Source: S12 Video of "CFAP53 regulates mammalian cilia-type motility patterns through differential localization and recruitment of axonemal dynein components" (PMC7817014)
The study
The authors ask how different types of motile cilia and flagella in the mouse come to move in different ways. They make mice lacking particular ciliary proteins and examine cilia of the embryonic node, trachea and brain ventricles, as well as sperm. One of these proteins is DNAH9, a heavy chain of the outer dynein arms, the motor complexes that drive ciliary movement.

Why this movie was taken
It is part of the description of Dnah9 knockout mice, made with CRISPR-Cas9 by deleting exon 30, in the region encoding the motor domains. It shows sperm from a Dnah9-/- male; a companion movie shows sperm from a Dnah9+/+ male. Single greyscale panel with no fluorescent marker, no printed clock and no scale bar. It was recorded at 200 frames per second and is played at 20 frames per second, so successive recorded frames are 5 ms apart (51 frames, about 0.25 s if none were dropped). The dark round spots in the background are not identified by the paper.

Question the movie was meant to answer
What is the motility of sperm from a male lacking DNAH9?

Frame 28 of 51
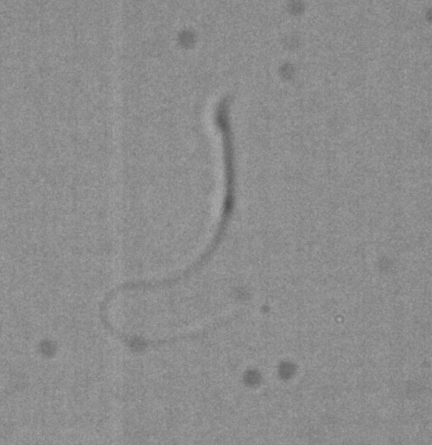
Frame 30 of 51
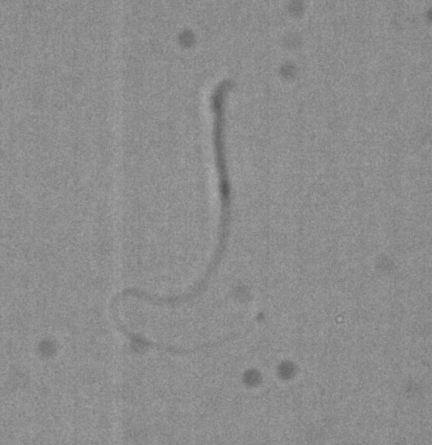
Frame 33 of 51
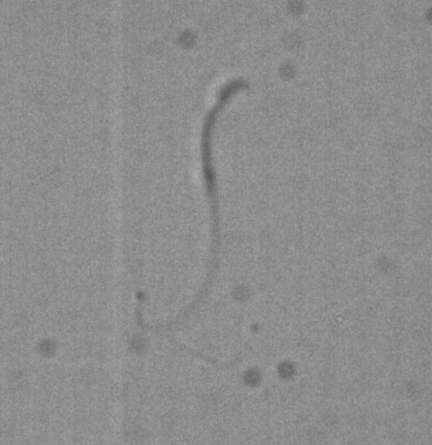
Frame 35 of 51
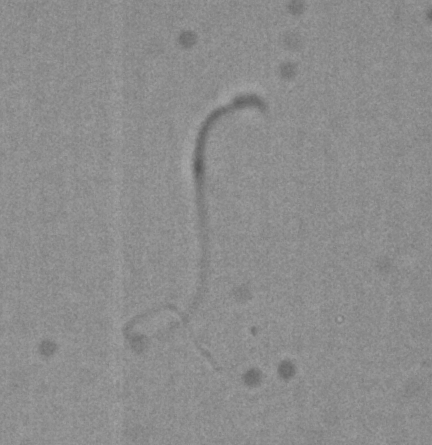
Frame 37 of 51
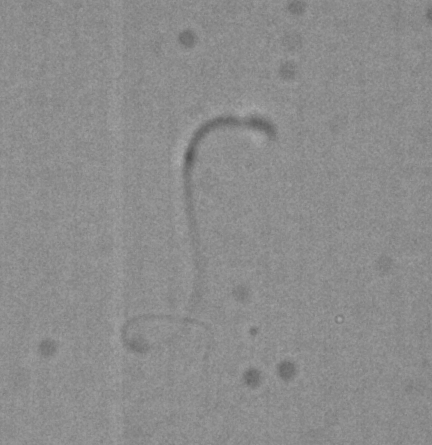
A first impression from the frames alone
A pro-hook bend flips into an oppositely curved, self-crossing loop within about 20 ms instead of running off the tip. Seen: in frames 30-31 the tail turns one way through a tight U. In frames 32-33 the apex becomes a dark end-on dot. By frame 35 the tail turns the other way and crosses itself, while the end segment points in roughly the same direction as before. Inference: with the tangents at both ends little changed, the projected turning has changed by about one full turn. A planar wave cannot do that, but a coil passing through an end-on cusp can, exchanging in-plane curvature for writhe. The tip may therefore untwist or roll while the head does not. This would be a way for a bend to be converted rather than propagated to the end. The wild-type companion also shows end-on folding, so this is probably not specific to DNAH9 loss.

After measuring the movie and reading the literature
Sperm tail bend turns end-on, then appears reversed
In one mouse sperm, one U-bend near the tail tip points briefly along the microscope axis and reappears as a loop curving the other way, which an ordinary three-dimensional tail wave can produce in a flat image without any real reversal.

The event is real, but it is one bend in one cell. In frames 28-31 the far part of the tail makes an open U, anticlockwise on screen. In 32-33 the apex becomes a dark dot, and from 35 a loop is seen that runs clockwise once it is clear. Traced turning is -121 to -128 degrees before and +324 at frame 41. The dot is up to 2.4 times as dark as the same apex before it, as expected if a piece of tail points along the optical axis.

The exact moment of reversal is partly inferred. In frames 34-38 neither limb contrast nor smoothness of the two possible paths shows which limb comes first; contrast in 34-37 even leans the other way. Frames 39-44 settle the final direction. The only end-on dot in the interval is at 32-33, so the flip most likely occurred there, within about 15 ms; the strict window is 50 ms. The head hook does not change sides.

The first reader's geometry holds: a planar wave does not flip, and an end-on passage does. The proposed mechanism, an untwisting tip that converts the bend, is untested and not needed. A twist-free filament carrying a steady three-dimensional wave flips in projection in 1158 of 1728 parameter sets, and in none of 36 planar ones. The match is imperfect: my plotted example undoes its loop by a second jump, while the real loop unwinds from the tip between frames 41 and 47. Only 233 of 1728 sets flip and then unwind gradually. The model was not fitted, and no depth was recorded.

End-on spots occur in three bends of this movie, and in both control movies, Dnah9+/+ S11 and Cfap53+/+ S5. A loop flip appears in one of those three bends and in neither control. With one cell per movie, no link to DNAH9 can be drawn either way.

The source paper says only that sperm motility was normal, from one male, and plots no Dnah9 sperm waveform. Holography has shown mouse sperm tails with travelling depth waves nearly as large as lateral ones, even when tethered, although two other papers call the mouse beat quasi-planar or predominantly planar. What is left as new is a small one: a clear example of a projected bend changing sign. Its use is as a caution that signed curvature from flat movies can reverse without a mechanical reversal.

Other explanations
1. Tip untwists or rolls locally and the bend is converted (about 10%). For: the bend plane seems to swing about half a turn. Against: not needed, since zero-twist models flip. Untested: twist is invisible in a smooth filament.
2. The first bend leaves the tip and a separate opposite bend makes a planar loop (about 4%). For: the opposite bend behind the apex in 31-33 does move into the loop; crossing order in 34-38 is not decisive alone. Against: a long distal limb persists through 31-35 with small heading change, and the dot is seen.
3. Whole-cell roll (about 2%). Against: head hook stays on the same side through 28-37.
4. Tail deflected by the glass (about 3%). Untested.
5. Artefact such as dropped frames or a static particle (about 1%). Against: uniform frame differences, the dot moves with the apex.

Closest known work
Nearest: PMC6023239 (opened). Same: mouse sperm tails carry travelling depth waves nearly as large as lateral ones, with no rolling needed. Left as new: only this projected cusp and loop flip, not described in the passages read.
PMC8249298 (opened): torsion waves in human sperm, peaking at low curvature; no cusp in the passages read.
PMC13288012 (opened): segments along the optical axis collapse in projection and 2D views distort 3D motion; but it calls mouse sperm beating quasi-planar, which goes mildly against a large out-of-plane component.
PMC4354980 (opened): mouse sperm roll or attempt to roll once per beat; it describes the beat as predominantly planar, again mildly against.
PMC8048621 (opened): review; torsion between alternating bends in long flagella.
PMC5362262 (opened): 3D flagellar envelope of mouse sperm; no cusp in the passages read.

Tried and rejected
Limb contrast and path smoothness as tests of crossing order: neither decisive in 34-38. My earlier statement that the first model agrees with the unwinding was wrong: that example reverts by a second jump; the wider scan finds gradual unwinding in 233 of 1728 sets. Loop flip sought in all of S11 and S5: none. Head roll: not seen. First model run gave no output. PMC8221972 could not be opened.

